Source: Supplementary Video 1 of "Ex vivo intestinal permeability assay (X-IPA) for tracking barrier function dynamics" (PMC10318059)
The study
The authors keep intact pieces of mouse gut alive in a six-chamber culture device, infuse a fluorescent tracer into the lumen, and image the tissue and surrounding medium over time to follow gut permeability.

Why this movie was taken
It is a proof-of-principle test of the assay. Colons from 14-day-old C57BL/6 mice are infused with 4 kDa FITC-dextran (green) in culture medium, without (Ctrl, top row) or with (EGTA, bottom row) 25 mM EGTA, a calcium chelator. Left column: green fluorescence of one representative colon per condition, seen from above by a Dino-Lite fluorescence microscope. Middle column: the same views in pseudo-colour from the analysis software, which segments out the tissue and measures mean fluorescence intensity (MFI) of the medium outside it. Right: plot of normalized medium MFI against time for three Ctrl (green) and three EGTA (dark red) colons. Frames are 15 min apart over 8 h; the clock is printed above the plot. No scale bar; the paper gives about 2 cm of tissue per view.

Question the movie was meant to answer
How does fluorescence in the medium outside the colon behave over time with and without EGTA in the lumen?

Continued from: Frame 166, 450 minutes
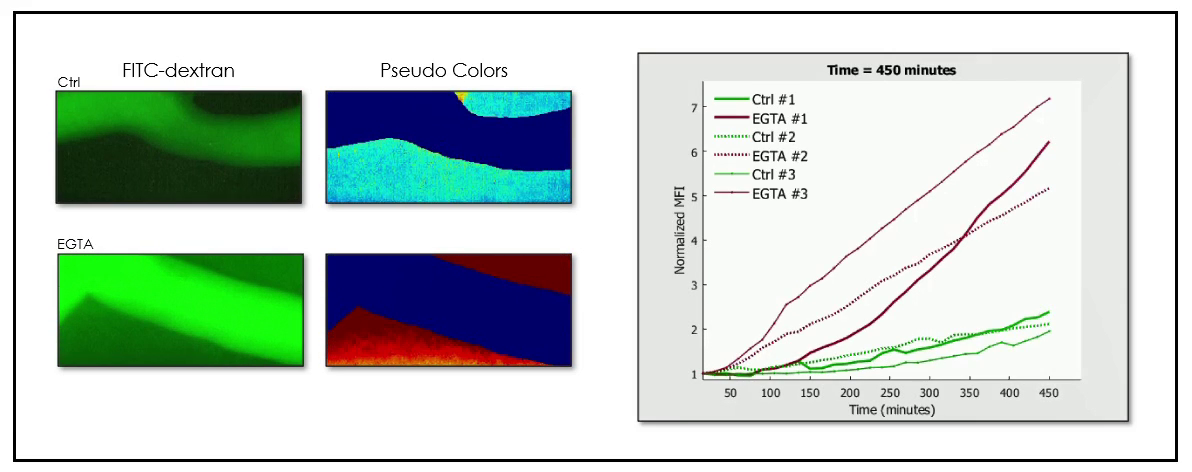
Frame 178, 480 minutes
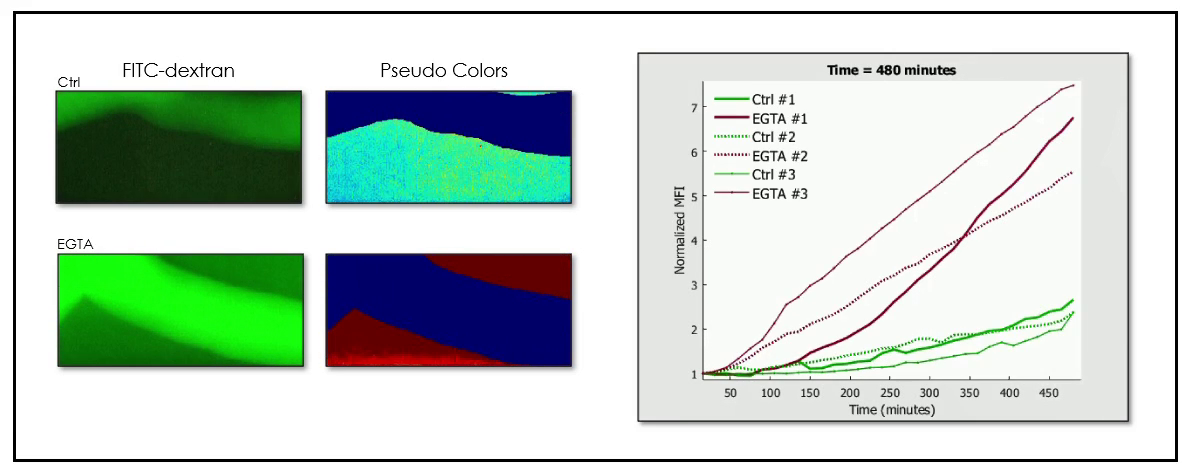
Dextran is still escaping from all three EGTA colons at 8 hours, with no sign of resealing. Medium MFI ends near 7.5 in EGTA #3, 6.75 in EGTA #1 and 5.55 in EGTA #2. EGTA #3 gains only about 0.1 in its last step, perhaps from a shrinking gradient or a measurement limit, but one point cannot establish a plateau. The EGTA colon shown stays full while its medium brightens out to the edge of the view, fitting dextran that has spread far from the wall. About nine-tenths of its medium is now at the top of the map's scale, so gradients are lost.

The control colon shifts sideways in the last step without narrowing clearly, probably by repositioning. Its medium brightens in a broad area beyond the bend, and by 4-5% even at places that were medium both before and after the shift, so newly exposed medium cannot be the whole cause; slow leakage or background drift could be. All controls step up to about 2.4-2.65, and Ctrl #3 jumps by nearly 0.4. Late tissue deterioration is plausible but unproven; even so, EGTA colons end two to three times higher relative to baseline.

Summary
Each colon holds FITC-dextran in its lumen behind an epithelial sheet sealed by tight junctions and calcium-dependent E-cadherin adhesion. Tracer that crosses this sheet, lamina propria, muscle and serosa builds up in the medium. At 15 minutes neither colon shown leaked clearly. EGTA probably loosened junctions by binding calcium, though the junctions were not imaged. EGTA #3 and #2 were leaking clearly by 105 minutes; EGTA #1 separated from controls only near 150 minutes, then sped up in stages and passed #2 at about 345 minutes. At 480 minutes EGTA #3, #2 and #1 reached about 7.5, 5.55 and 6.75 times baseline, without resealing. The EGTA colon shown, whose medium follows the EGTA #1 curve closely, constricted reversibly near 105 minutes, then filled and stayed wide. The control narrowed at 150 and 210 minutes, relaxing each time without a matching leak; its lumen dimmed early and refilled after about 240 minutes. Controls rose slowly, to 1.3-1.8 at 300 minutes and 2.4-2.65 at 480.

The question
Medium fluorescence rises in both conditions, but earlier and much further with luminal EGTA. The movie answers this clearly: all three EGTA curves lie above all three controls from 150 minutes on, and the maps show brightening well beyond the EGTA wall. It only partly shows why. The data fit a paracellular leak, but cell loss or small breaks could also release dextran. The EGTA lumen shown also became fuller and bright enough to exceed the camera's range, which would raise the outward gradient and light spill, so MFI is not permeability itself. The paper's small-intestine movie argues against both as the whole cause: there EGTA medium keeps rising for nearly two hours while lumen brightness holds steady, and control medium stays flat while its lumen brightens by half. Map saturation hides late gradients, and three colons per group vary widely.

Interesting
1. EGTA #1 leaks late, while #2 and #3 rise within an hour. The colon shown, probably #1, was slim and poorly filled until about 75 minutes, and its medium brightened only as fresh tracer advanced. Late delivery of EGTA and tracer is thus a better guess than slower junctions; one colon cannot settle it. Recording lumen filling in every colon, with live E-cadherin and ZO-1 reporters, would test this.

2. The control keeps changing shape, whereas the EGTA colon shows no clear constriction after 105 minutes and stays distended. EGTA reaching the muscle could do this, since many gut muscle strips lose spontaneous contraction in calcium-free EGTA solution [PMC3168483], or infusion pressure may stretch the wall. The small-intestine EGTA segment leaks without lasting swelling, so distension is not needed for the leak. Confidence is low. Muscle calcium imaging with pressure recording, and EGTA applied serosally, would help.

3. All controls rise late, and Ctrl #3 jumps by nearly 0.4 in the last step. The rise follows the shown control's refill. Its medium ends far brighter than that around the EGTA colon when that lumen was equally bright early on, so spill alone is a poor explanation. Basal leakage driven by more tracer, tissue deterioration or background drift remain. Tracer-free colons, a larger dextran, direct medium sampling and cell-death staining would help.

